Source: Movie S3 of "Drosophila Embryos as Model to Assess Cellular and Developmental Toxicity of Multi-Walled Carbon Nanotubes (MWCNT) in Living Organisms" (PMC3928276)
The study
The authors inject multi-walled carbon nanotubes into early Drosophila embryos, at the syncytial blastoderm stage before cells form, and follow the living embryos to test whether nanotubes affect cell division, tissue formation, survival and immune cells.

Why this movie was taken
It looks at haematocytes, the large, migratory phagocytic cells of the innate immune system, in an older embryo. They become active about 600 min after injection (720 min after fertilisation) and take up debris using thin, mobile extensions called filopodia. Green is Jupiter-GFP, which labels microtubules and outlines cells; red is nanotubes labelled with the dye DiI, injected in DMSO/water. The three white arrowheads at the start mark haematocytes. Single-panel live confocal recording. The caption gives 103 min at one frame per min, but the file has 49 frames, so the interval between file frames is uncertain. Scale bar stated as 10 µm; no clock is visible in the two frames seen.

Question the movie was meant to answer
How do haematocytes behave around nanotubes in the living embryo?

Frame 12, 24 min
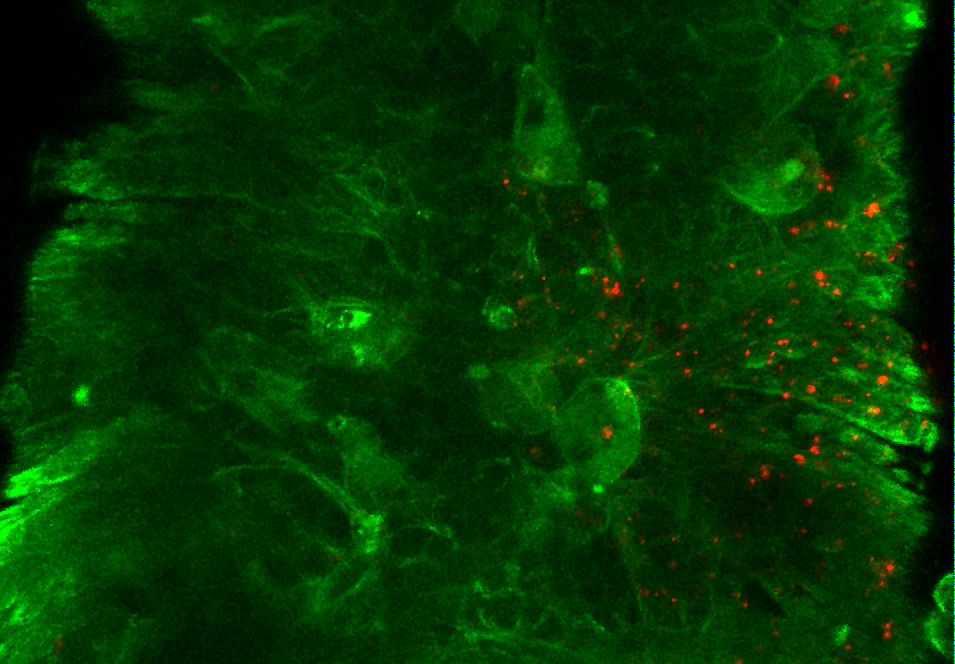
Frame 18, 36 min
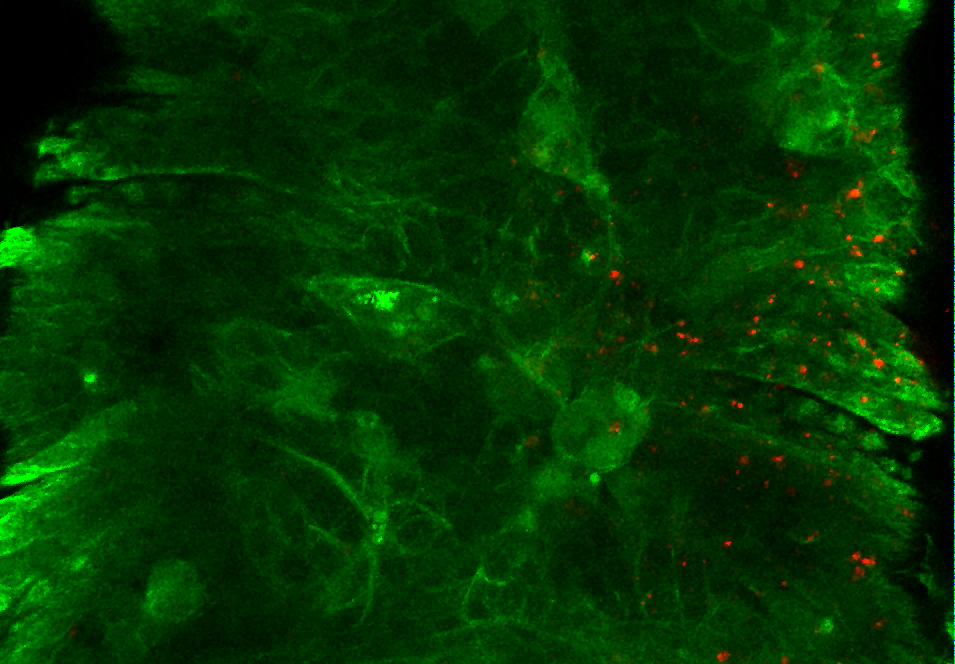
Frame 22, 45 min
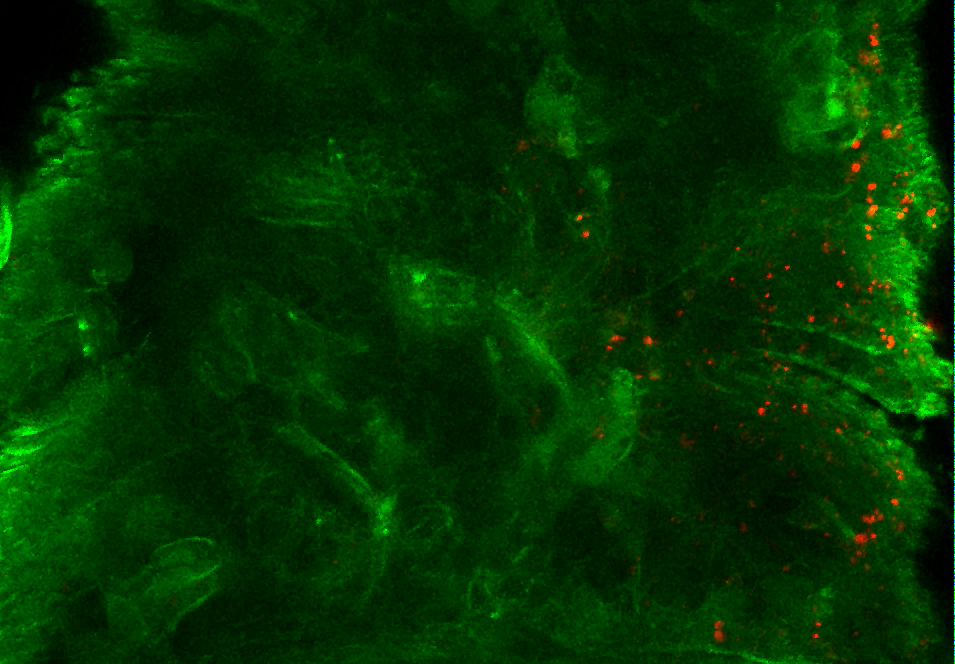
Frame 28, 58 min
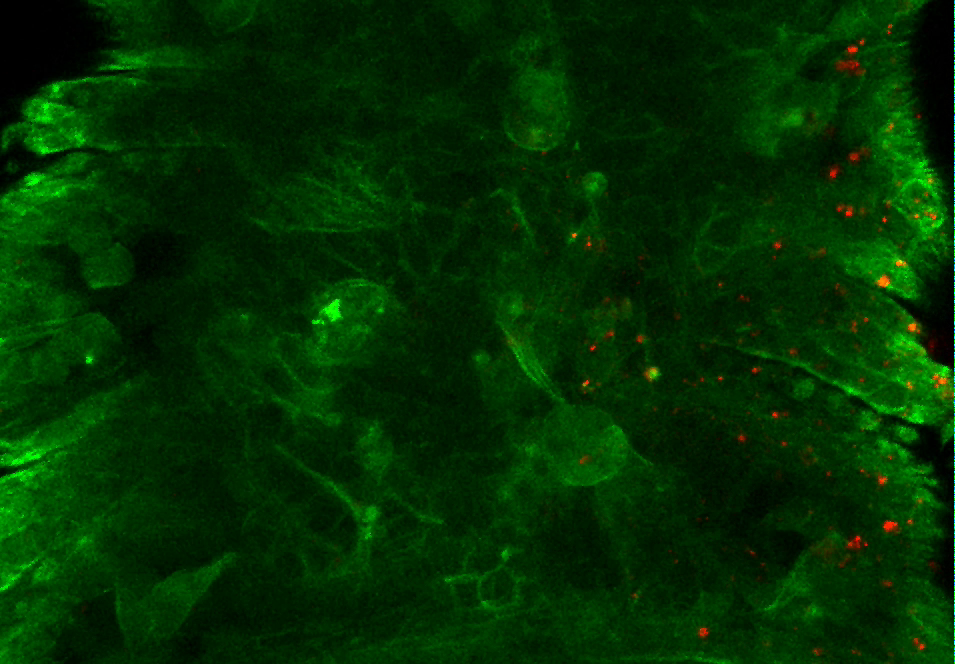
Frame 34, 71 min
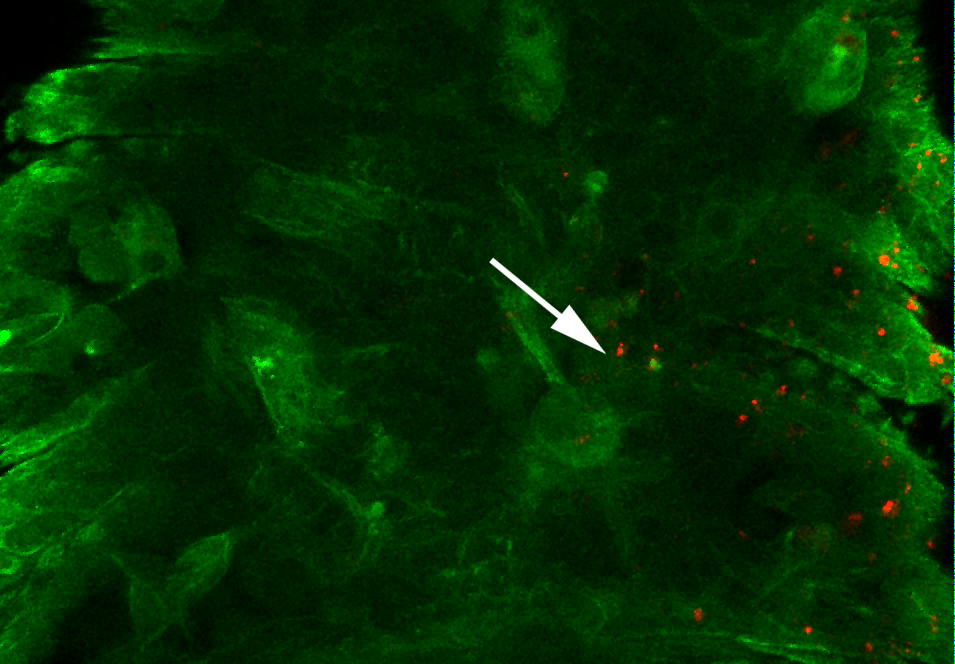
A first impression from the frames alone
A migrating, debris-laden cell joins its microtubule bundle to a stable strand on the central cell, then reverses while the strand stays. Seen: the spindle-shaped cell creeps inward, its leading bundle meets the splayed end of the strand at about 39-43 min, and from about 49 min it retreats by more than its own width and rounds up. The strand remains to 103 min while the central cell's other processes vanish within minutes. Established: colliding haemocytes align microtubules and repel each other. Inference: this may be slow contact repulsion in which only one partner moves, because the other is anchored or the strand belongs to a third cell. The tissue-wide shift at 45 min falls inside the event, so contact could be overlap and the reversal partly displacement.

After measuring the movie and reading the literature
Roaming immune cell meets neighbour's strand, then retreats
In one event in one living fly embryo, a debris-filled immune cell lined up its internal cables with a strand already present on a neighbouring cell, and some minutes later moved away faster than it had before; this resembles the known mutual repulsion of these cells, but touch and cause were not tested.

The tests that would decide this case (membrane labels, full-depth stacks, ablation, repeated contacts) could not be run. There is one event, in one cell of one embryo.

Haemocytes, the roaming phagocytes of the fly embryo, spread evenly partly because they repel one another on contact. The first reader saw a debris-filled cell join its microtubule bundle to a strand beside the central haemocyte, then back away while the strand stayed.

The sequence is in the pixels. The cell becomes a spindle and approaches; in frames 19-21 (39-43 min) its upper bundle appears to run into the splayed end of the strand. A first path test called this unique. A stricter test, with 40 control paths per frame, was matched or beaten by 3, 0 and 2 of them: unusual, not unique. The body moves inward until frame 24, then retreats 119 px in five frames, against 30 px for its largest earlier retreat. Four other cells, tracked coarsely, moved at most 46-68 px in five frames. Two landmarks agree, so the mostly perpendicular tissue jump at frame 22 is not the cause.

Three details narrow the reading. The strand is visible by frames 13-15, where a ring, then a fan, lies over the pale neighbouring cell, 9-13 min before alignment, and lasts to the end. It was not made by this contact and probably belongs to a third cell, which is inference. The partner was not clearly passive: an inclusion in the central cell shifted about 30 px away over frames 21-24. And the debris cell lost focus in frames 22-25 while a landmark stayed sharp, so it changed depth as contact was lost; the recording spans at most 2 um, and overlap without touch remains possible.

Known biology largely covers the rest. Colliding haemocytes align microtubules, slow and separate about two minutes later, both retracting (PMC4398973). Haemocytes on this route also touch glia and epithelium. What is left is a longer apparent delay, about 11 min, and a strand older and longer-lived than the contact. One event sampled every two minutes cannot turn this into a mechanism, and the same cell reversed once without contact.

The passages read and all four figures do not report the collision. Movie S4 shows no second case in the frames viewed.

Judgement: alignment then reversal is seen; touch, cause and strand ownership are untested. Ordinary contact repulsion about 45%, overlap with spontaneous turning 40%, one-sided repulsion by a stable strand about 10%.

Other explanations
(a) Overlap at different depths plus spontaneous turning, about 40%. For: at most three z-levels over 2 um; focus loss in frames 22-25; an earlier contact-free reversal; continuity not unique under the stricter control. Against: smooth bend into the strand in three successive frames; unusually large retreat.
(b) One-sided, delayed repulsion by a stable tissue strand, about 10%. For: the strand persists while one cell leaves. Against: the central cell's contents also moved about 30 px; strand identity unknown.
(c) Tissue drift, under 3%: excluded by two landmarks and direction.
(d) Other, about 2%, including contact building the strand: the strand was present 9-13 min before alignment.

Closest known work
Nearest opened: PMC4398973 (Davis 2015, passages read). Same: haemocytes under the ventral surface, microtubule alignment on collision, slowing, parting. Differs: separation about 2 min after alignment, both partners retract in synchrony. Left as new here: only a longer apparent delay and a strand that is older than the contact and outlasts it, in one event.
PMC4761371 (review, passages read): microtubule alignment in colliding haemocytes; heterotypic contact inhibition exists; no persistent strand in the passages read.
PMC7428013 (passages read): macrophages contact nerve-cord glia and epithelium on this route; no repulsion by a strand in the passages read.
Not opened: Stramer 2010 (cited by the above; two guessed ids were not in the collection) and PMC6589087 (listing only).

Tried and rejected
Tissue motion as cause (two landmarks). Contact-made strand. First continuity control was too small; replaced by 40 paths per frame, which weakened the claim. Cell-mask centroids after about frame 26 merged with tissue and were discarded; debris was used. Debris tracking at frame 34 jumped to a drawn arrow and is ignored. Strand length was too noisy. Red-inclusion identity after about frame 31 is uncertain and unused. A check gave no output; a check completed the analysis that failed in a check. No micrometre speed is claimed.

